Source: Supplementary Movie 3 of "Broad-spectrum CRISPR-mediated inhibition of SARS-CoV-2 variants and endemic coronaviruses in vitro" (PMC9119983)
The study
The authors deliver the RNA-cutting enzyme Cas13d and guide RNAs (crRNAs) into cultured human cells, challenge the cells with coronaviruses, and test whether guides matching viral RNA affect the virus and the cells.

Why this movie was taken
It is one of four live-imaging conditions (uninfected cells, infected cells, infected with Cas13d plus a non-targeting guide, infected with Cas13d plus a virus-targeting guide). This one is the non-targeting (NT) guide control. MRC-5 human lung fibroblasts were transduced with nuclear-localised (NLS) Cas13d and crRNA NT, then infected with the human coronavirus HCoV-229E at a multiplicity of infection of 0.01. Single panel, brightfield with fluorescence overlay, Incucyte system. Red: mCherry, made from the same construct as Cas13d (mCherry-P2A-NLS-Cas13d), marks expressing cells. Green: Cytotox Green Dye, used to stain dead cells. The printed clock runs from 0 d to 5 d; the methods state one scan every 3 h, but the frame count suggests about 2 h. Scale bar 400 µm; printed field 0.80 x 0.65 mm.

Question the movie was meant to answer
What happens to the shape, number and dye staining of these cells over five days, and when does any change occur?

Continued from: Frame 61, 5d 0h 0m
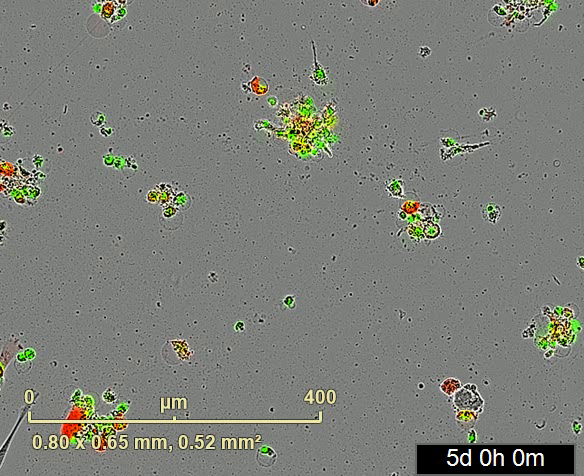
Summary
MRC-5 fibroblasts live by balancing protrusion, adhesion and actomyosin contraction, while HCoV-229E, seeded at low multiplicity, would need several rounds of infection to reach most of them. For about two days the balance held. Cells scattered, rounded and respread, at least one probably divided, and their footprint grew from about 20% of the field to nearly half by 1d 16h. It then stalled and from 2d 2h shrank, to 38% at 2d 10h, although long cables of aligned cells still formed. Traction broke links and migration rebuilt them, with probably only isolated deaths.

Between about 2d 16h and 3d 2h contraction mostly stopped reversing: straps broke, the central sheet shrank and rounded, blebbed bodies accumulated. From about 3d 4h, dying cells lost mCherry and gained Cytotox one after another, consistent with leaking membranes. By 4d 10h almost no attached network remained, and by 5d 0h the field was mostly stained debris, with a few spread cells at one edge. The NT guide, expected not to cut viral RNA, gave no obvious protection. Successive infection cycles are the likeliest cause, but the movie never shows virus.

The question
The movie answers the descriptive question clearly. Shape stays spindle-like or spread through 2d 10h, turns to collective retraction and blebbing between about 2d 16h and 3d 2h, and ends as fragments and blistered remnants at 5d 0h. Cell cover rises until about 1d 16h, is flat to 2d 0h, falls to about a quarter of the field by 3d 2h, and attached cells are nearly all lost by 4d 10h; no exact cell count was made. Cytotox is patchy from the start, often in living cells, nearly vanishes around 2d 12h to 2d 16h, and becomes a useful death signal from about 3d 4h, spreading to most remnants by 5d 0h.

The companion movies support a viral cause. Uninfected cells, and infected cells with the virus-targeting guide, fill the field and are still confluent at day 5; infected cells without Cas13d reach near-confluence, then also start to lose cover on the third day and end mostly as debris. In other work MRC-5 cells show cytopathic effect from HCoV-229E by day 3 (PMC11218498). Each condition is one field, and this one was sparser than the others by 1d 16h, so rates should not be compared closely.

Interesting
First, living cells carry compact Cytotox patches: the hub cell respread with one by 0d 22h. At 0d 0h both transduced cultures show about two to six times more of this signal than the two untransduced ones, so transduction stress or debris may load it, though untransduced cells gain patches later. These could be endocytosed dye, engulfed debris or autofluorescence. I am confident they do not all mark death; their origin is uncertain. Undyed cells, a nuclear counterstain and a lysosome marker would test this.

Second, rounding can precede leakage by many hours. One cell was a smooth, mCherry-filled sphere from 4d 8h to 4d 14h, ballooned a blister filled with mCherry at 4d 18h, and was a Cytotox-positive remnant by 4d 20h. The order is sure for this cell; the route is a guess. In other work HCoV-229E activates caspase-3, which cleaves gasdermin E and gives partly gasdermin-E-dependent lysis (PMC11209299). Caspase-3/7 and annexin V reporters, with caspase inhibition or gasdermin E loss, would test it here.

Third, Cytotox can fade without recovery of the cell. The ball that stopped respreading at about 1d 10h had lost nearly all signal by 2d 16h, yet persists as an unstained granular body to 5d 0h. Other clumps across the field faded over the same day, and the uninfected culture lost signal too, between about 2d 18h and 3d 18h, so this is not special to that corpse or to infection. DNA degradation, clearance of debris or bleaching could explain it. A second DNA stain, TUNEL and a bleaching control would separate them. Cytotox area at one time therefore undercounts accumulated death.

